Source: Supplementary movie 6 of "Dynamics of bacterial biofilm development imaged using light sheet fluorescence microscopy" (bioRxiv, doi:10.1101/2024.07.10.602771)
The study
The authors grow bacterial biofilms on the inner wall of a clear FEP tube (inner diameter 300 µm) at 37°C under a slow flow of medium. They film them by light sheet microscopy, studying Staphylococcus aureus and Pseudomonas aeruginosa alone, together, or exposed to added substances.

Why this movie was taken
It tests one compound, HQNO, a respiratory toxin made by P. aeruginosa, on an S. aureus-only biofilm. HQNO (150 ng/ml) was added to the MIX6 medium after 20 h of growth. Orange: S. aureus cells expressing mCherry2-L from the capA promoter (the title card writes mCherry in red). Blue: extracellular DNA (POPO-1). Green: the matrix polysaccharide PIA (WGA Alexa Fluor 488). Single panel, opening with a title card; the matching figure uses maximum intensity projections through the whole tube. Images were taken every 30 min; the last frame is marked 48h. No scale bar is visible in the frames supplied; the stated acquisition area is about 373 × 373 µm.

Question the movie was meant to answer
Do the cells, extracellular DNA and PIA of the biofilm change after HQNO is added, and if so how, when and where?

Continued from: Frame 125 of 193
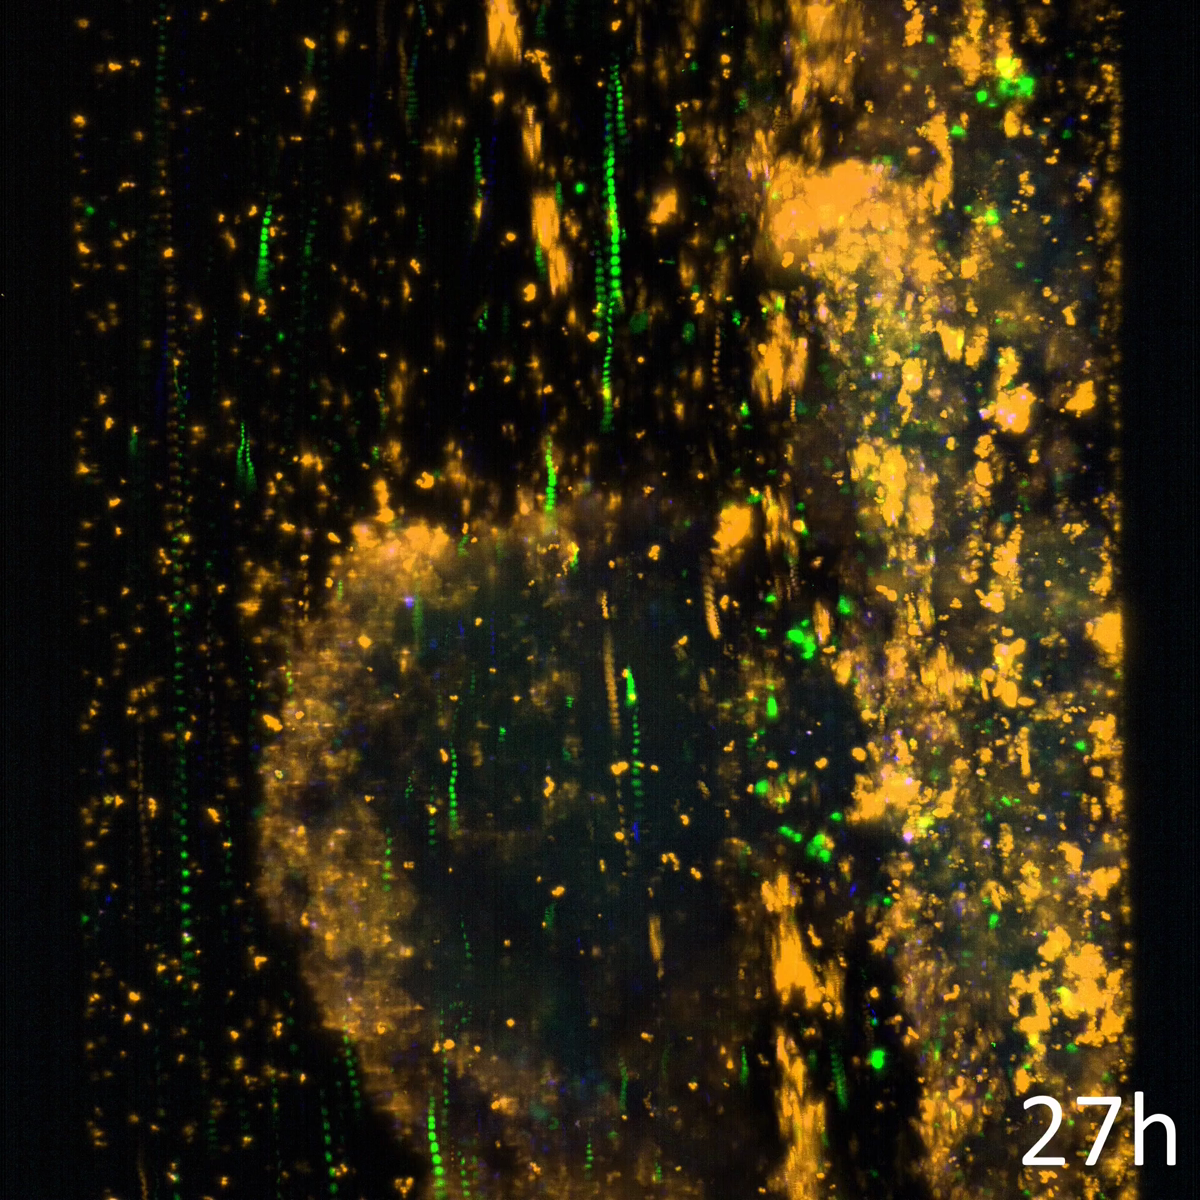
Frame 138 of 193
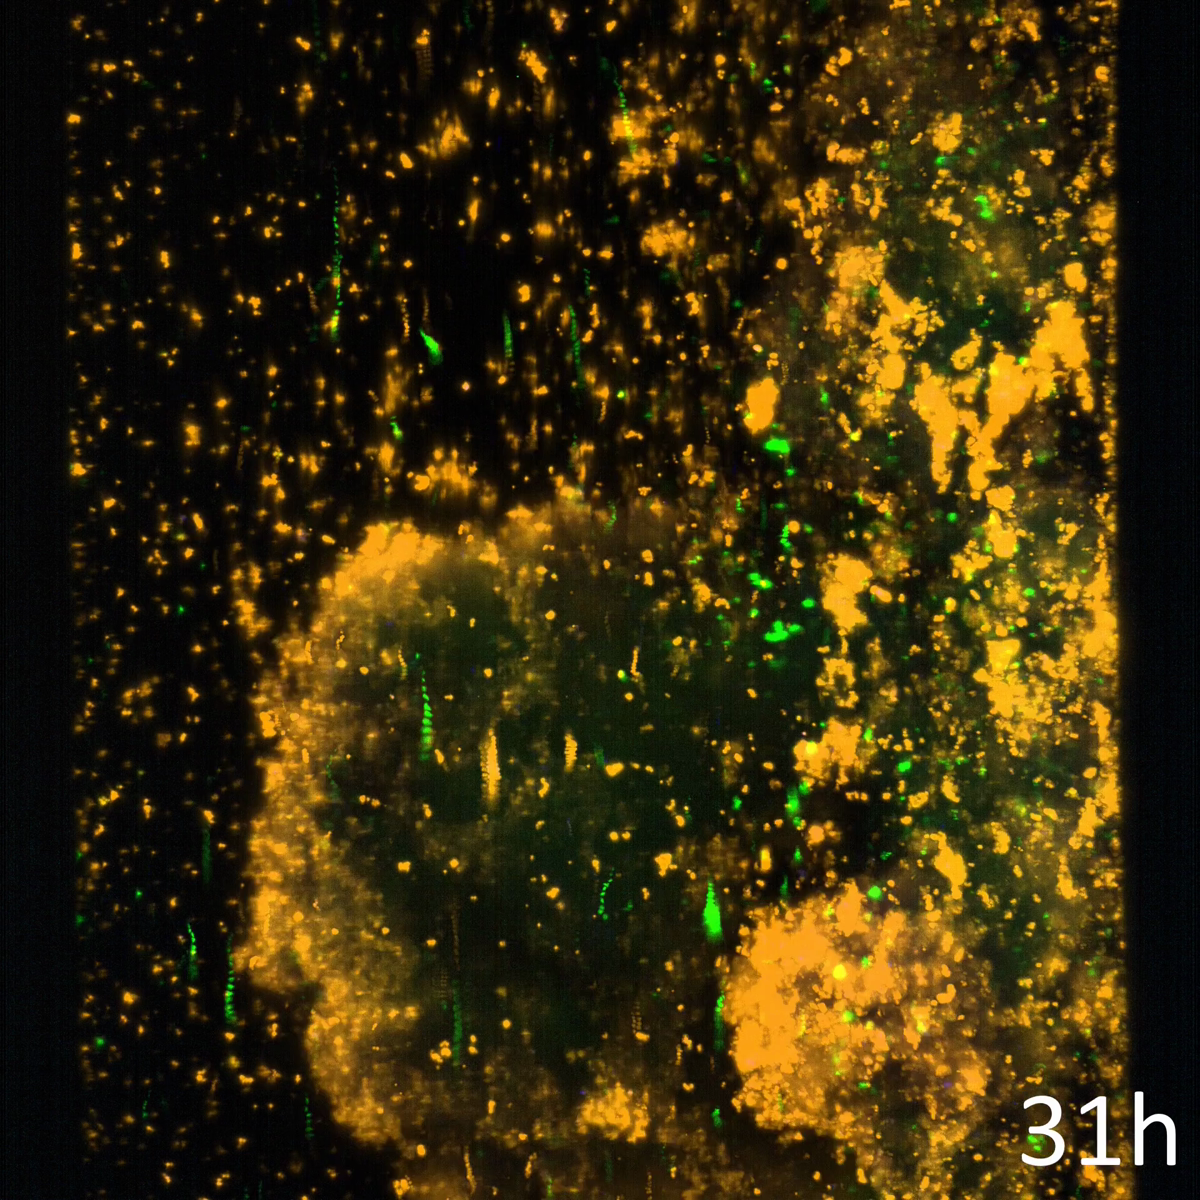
*Staphylococcus aureus* is moving along the wall in whole packets, about 7 to 11 h into HQNO. The bright mass beside the wall colony at 27 h creeps roughly 250 µm downstream by 29 h and is gone from view by 30 h, so it was in transit. Freely suspended cells would pass far faster, so it probably slides or rolls while its matrix still grips the biofilm, as S. aureus biofilms do under shear in other work. Late in 31 h another mass, about 80 µm wide, appears abruptly beside the main colony, too fast for division. In the same half hour clumps on the wall colony rearrange and the main colony's edge shifts a few micrometres toward the open wall, a disturbance about 5 h after the one late in 26 h.

The main colony hardly expands, but its mCherry2-L rim becomes brighter and more continuous, and small clumps multiply across the open wall, so cells still accumulate. POPO-1 haze in the colony interiors has largely gone by 30 h, leaving faint diffuse WGA. That could be DNA loss unmasking PIA or wall sugars, or POPO-1 bleaching. Dislodging began before HQNO, so a toxin effect remains unproven.

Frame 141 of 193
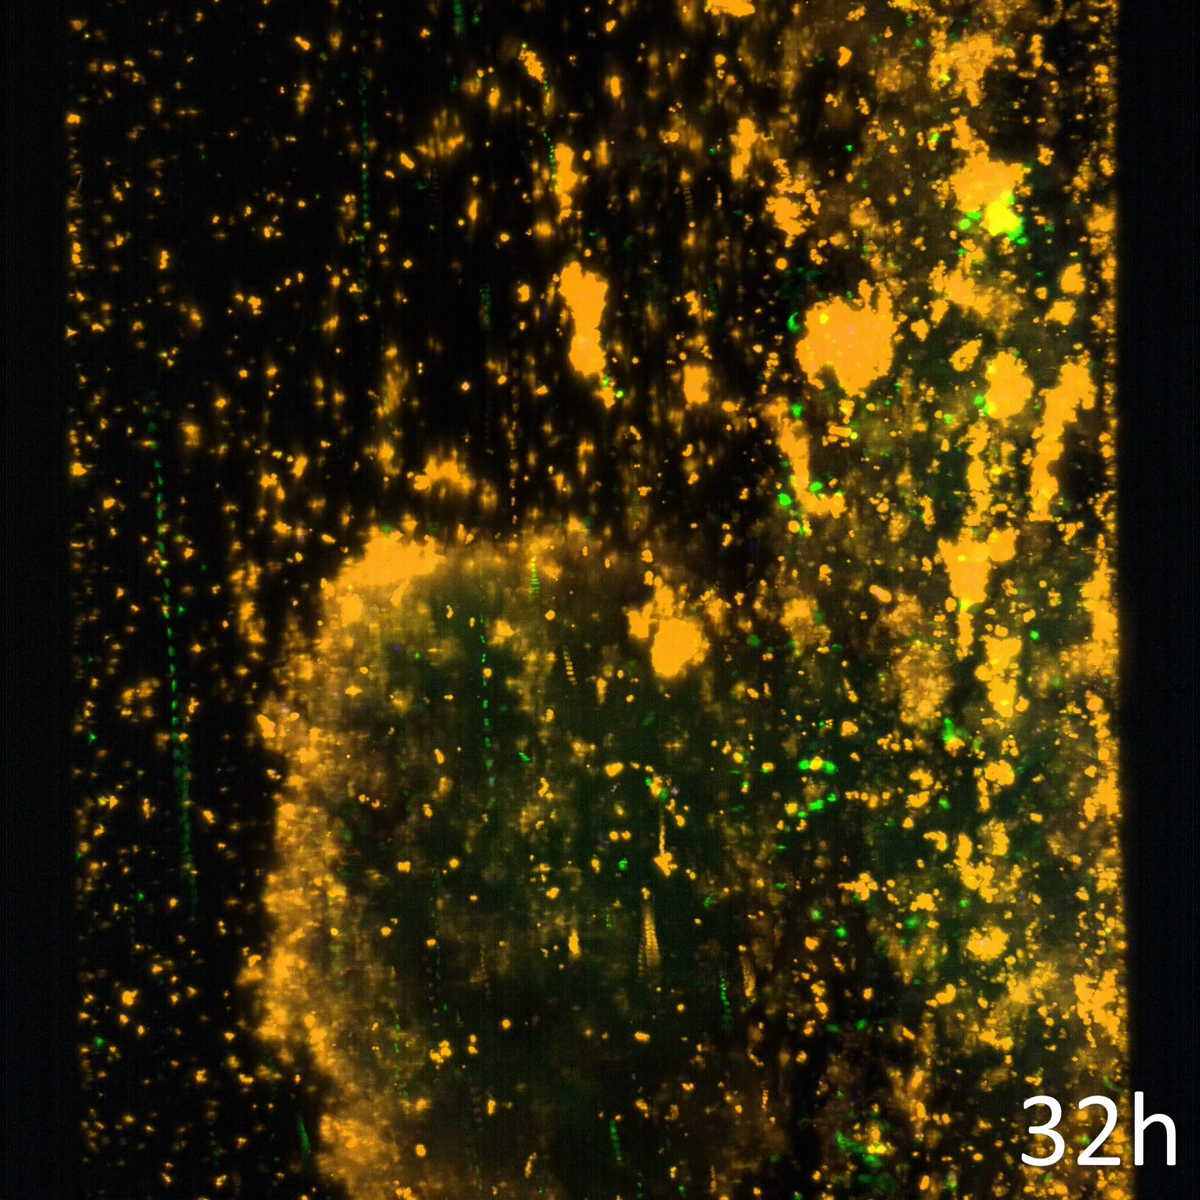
*Staphylococcus aureus* is now passing packets of cells along the tube as a regular traffic. The 80 µm mass beside the main colony at 31 h is gone by 32 h, so it too was in transit. Several new compact, mCherry2-L-bright clumps enter from upstream, and those on the open wall and colony border then advance roughly 70-95 µm between consecutive time points.

Other clumps on the wall colony move only about 20 µm or stay fixed. The flow is therefore probably working against unequal adhesion or local shear: packets with weak grip roll or slide, and well-anchored ones hold. Some moving clumps carry WGA-positive patches, which could be PIA or captured lectin aggregates.

The main colony keeps its rim and dim core. Its open-wall edge slips about 12 µm downstream in the first step and then holds still, so this looks like a single readjustment after the 31 h disturbance, as a viscoelastic mass would make, and not steady creep. POPO-1 shows no resurgence, so packet release happens without a visible DNA burst. About 12 h into HQNO, cells are being redistributed; widespread killing is not evident.

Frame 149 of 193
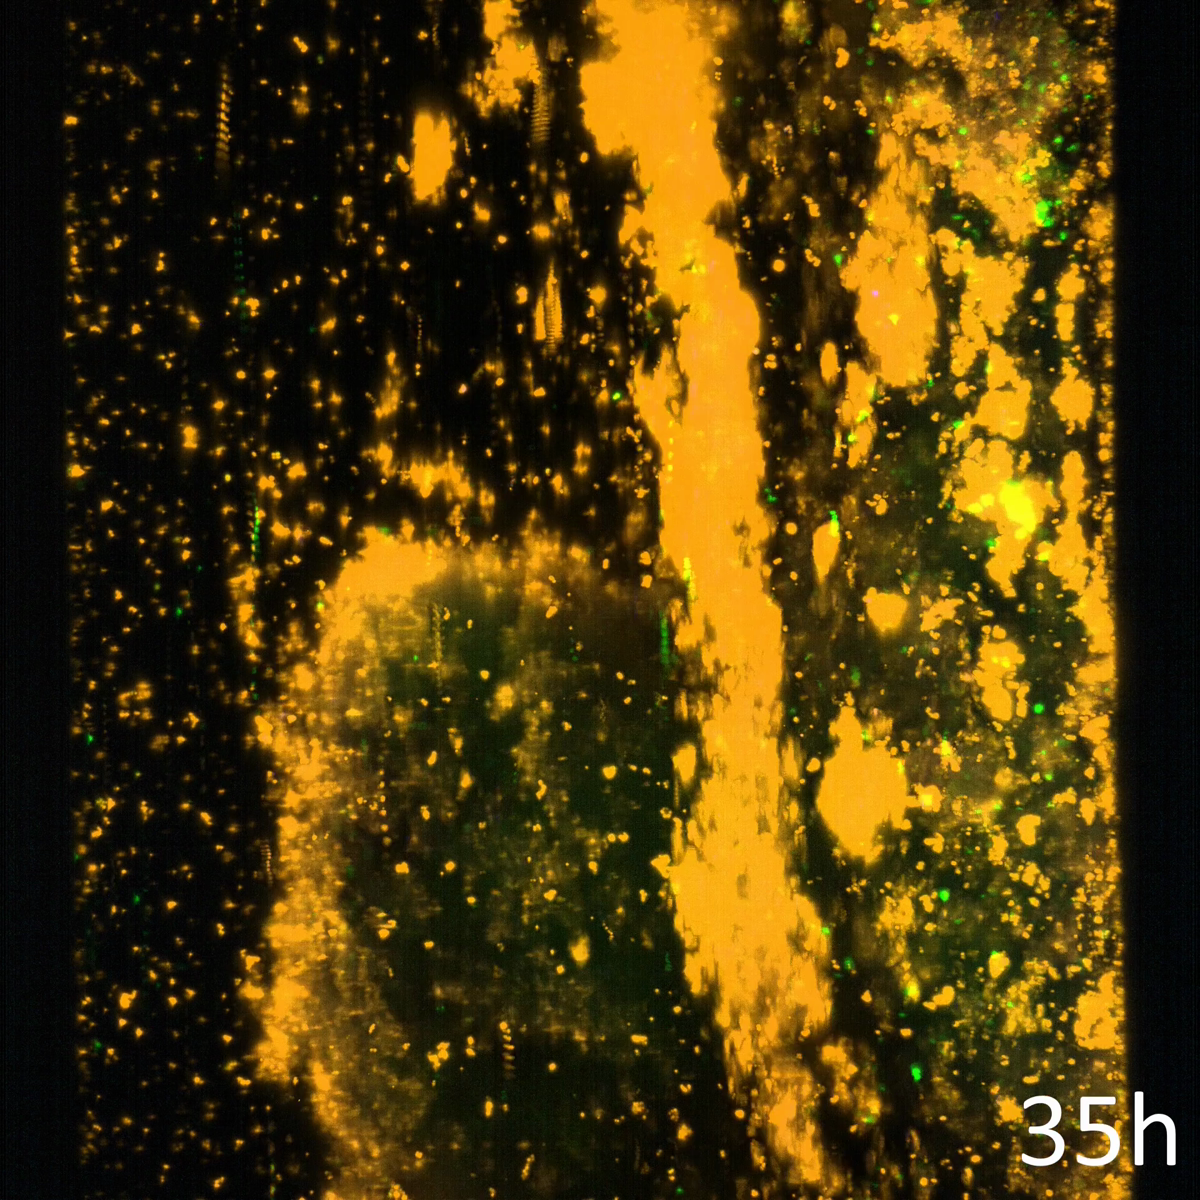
*Staphylococcus aureus* now delivers cells as a long streamer as well as separate packets. Between the last 34 h time point and 35 h, a cohesive mCherry2-L-bright column, roughly 30-50 µm wide and spanning almost the whole field, appears along the main colony's flank. Division cannot build it within one interval. It was probably peeled or drawn out from biofilm upstream, with the matrix holding it together, like the column at 25 h. Its attachment is unclear, since the projection hides depth.

Meanwhile, a large clump on the wall colony's border advances about 170 µm by late 34 h, in uneven steps, whereas the WGA-rich packet beside it creeps only about 90 µm by 35 h. That packet keeps its WGA patch, so the labelled material travels with the cells. Unequal grip or local shear fits both.

The main colony's rim and dim core hold, and neither POPO-1 nor widespread WGA rises. At about 15 h of HQNO, this suggests mechanical redistribution without a visible DNA burst; HQNO's role remains unproven.

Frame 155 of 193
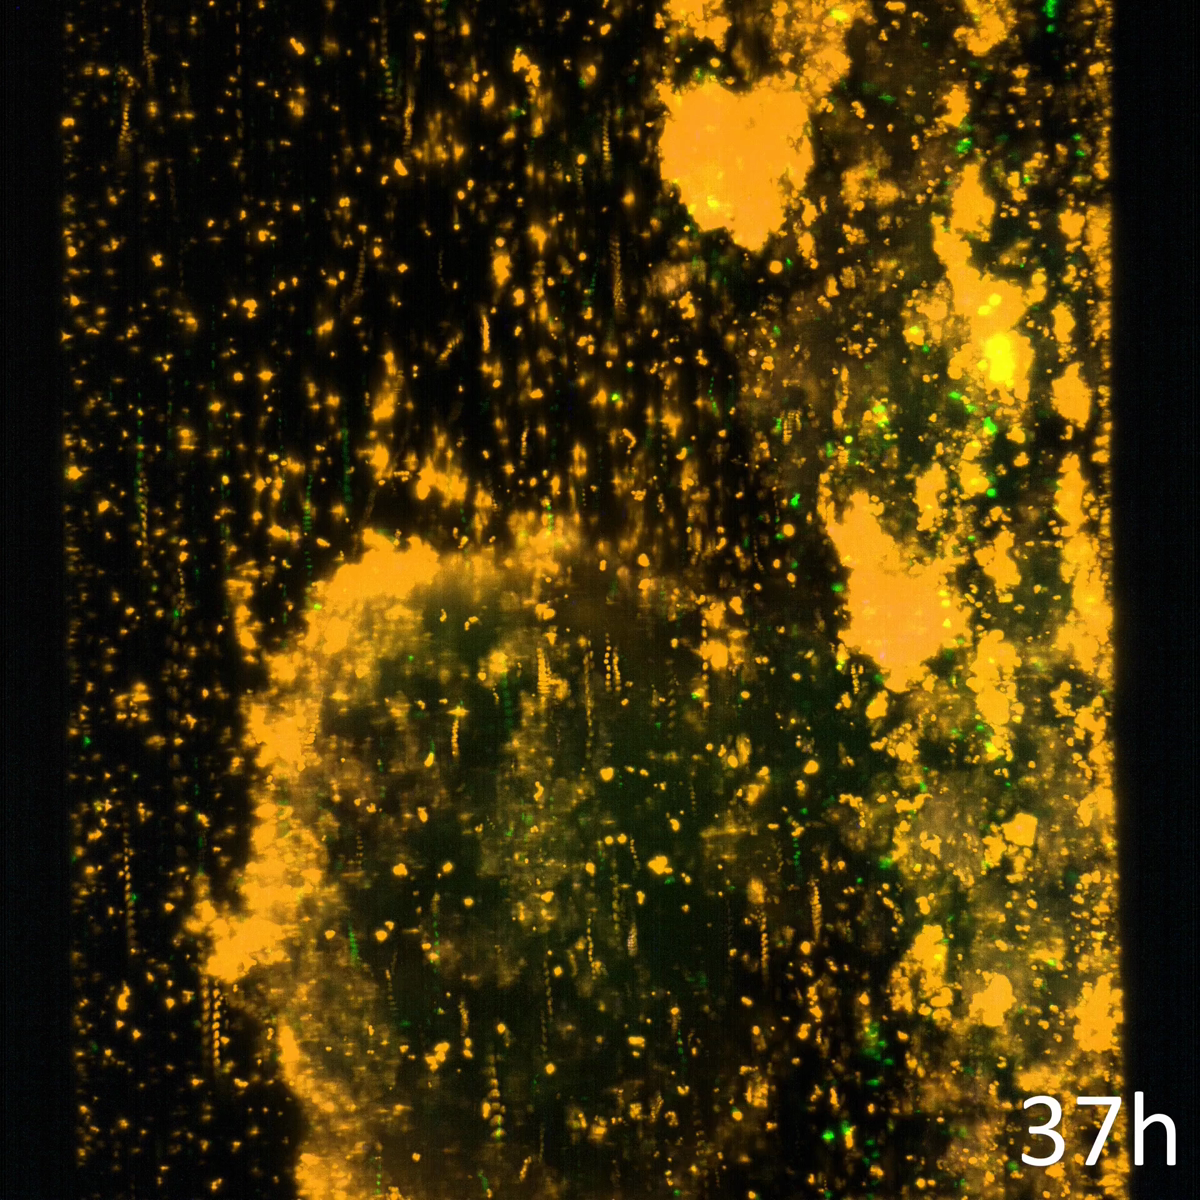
*Staphylococcus aureus* is shedding the long streamer while the colonies beneath keep their cells. Within 35 h the column breaks, or its loose tail passes by: only a downstream segment remains beside the main colony, and by 36 h it is gone. A compact mass about 45 µm wide stays upstream, perhaps a retained piece of the column, and moves little until 37 h. Smaller packets cross the main colony and also leave. The column was therefore weakly anchored here, and its loss is mechanical export.

At 37 h the anchored biofilm recoils. The WGA-rich patch and parts of the wall layer around it jump about 25–45 µm upstream. In the same half hour the main colony's rim shifts about 10 µm upstream and bulges toward the open wall, while the small clumps fixed to the bare wall do not move. Replacement by similar packets would not shift both colonies, so elastic recoil as drag eases is likelier. It comes about 5.5 h after the 31 h disturbance, and earlier ones were spaced alike, which suggests repeated interruptions of flow; the flow itself is not recorded.

More dashed mCherry2-L tracks appear at 37 h, suggesting small clumps moving during the scan. POPO-1 still shows no burst about 17 h into HQNO, so visible DNA release does not accompany this shedding.

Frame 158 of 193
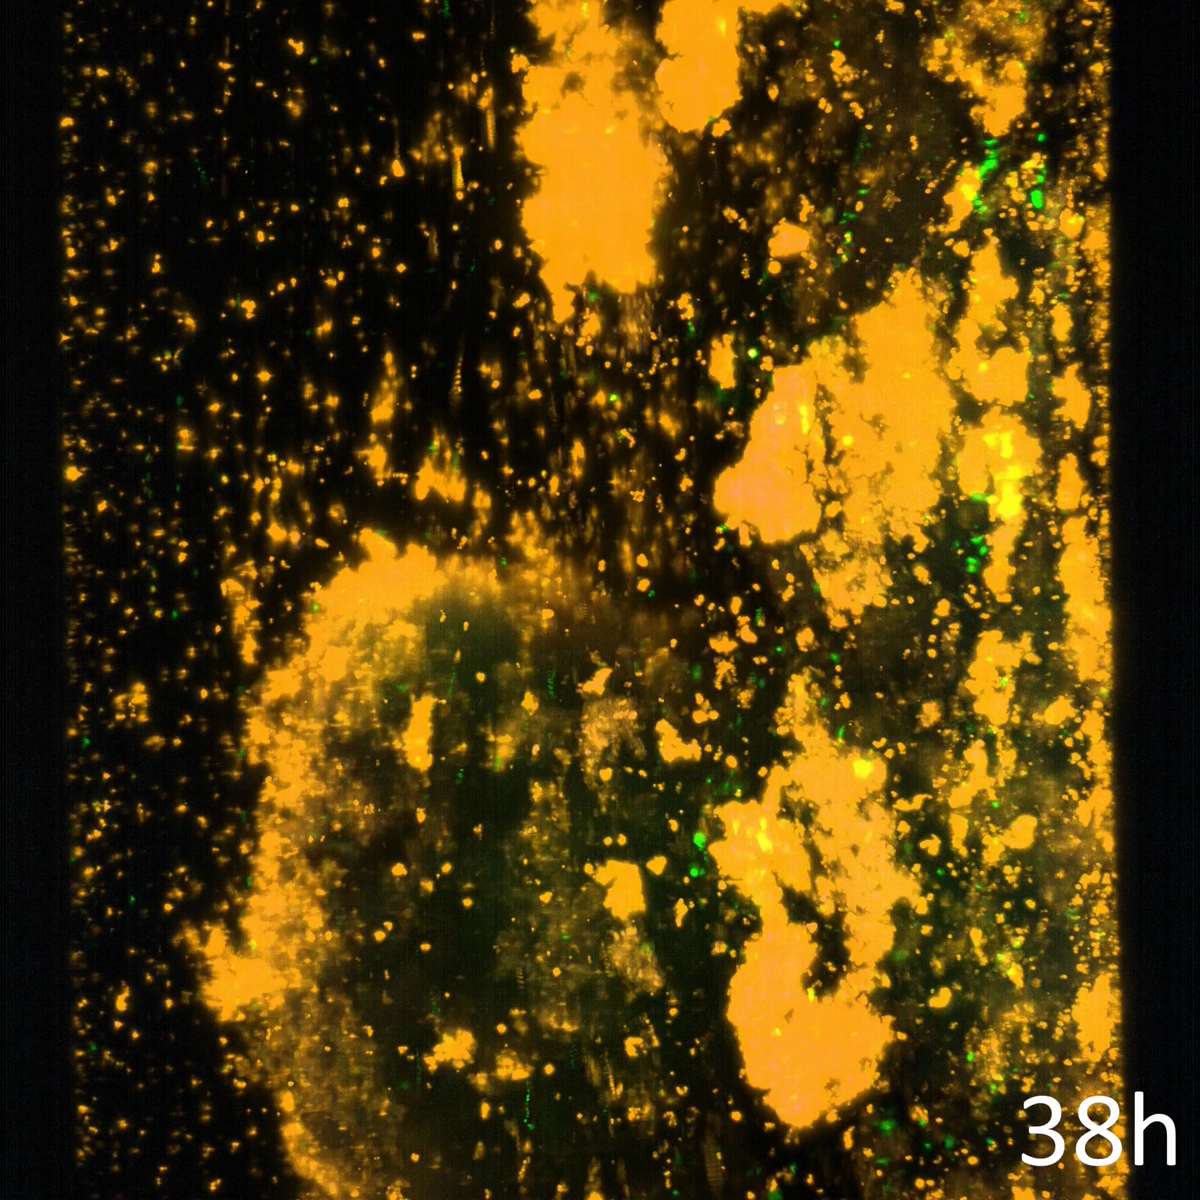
*Staphylococcus aureus* is now moving cells in larger, joined masses while its anchored colonies hold. The two compact masses seen at 37 h can be matched, probably, to ones about 140-150 µm further downstream at the next time point. By 38 h the upstream one advances another 125 µm or so and the other has left the field. New masses follow, advancing roughly 45 µm over open wall and 100 µm beside the wall colony. These speeds again suggest uneven grip, far slower than free drift.

The mass now beside the main colony trails a looser tail that folds into a loop without breaking apart, as a deformable, matrix-bound aggregate would. The WGA-rich packet creeps only about 40 µm, mostly before the last step, so it remains better held.

The main colony's rim, with its bulge, settles about 10 µm back downstream, recovering the distance it recoiled at 37 h, as a tethered elastic mass would when drag returns. A faint POPO-1 tint in some moving masses could be carried DNA or channel overlap. About 18 h into HQNO, there is still no clear DNA burst or general cell loss.

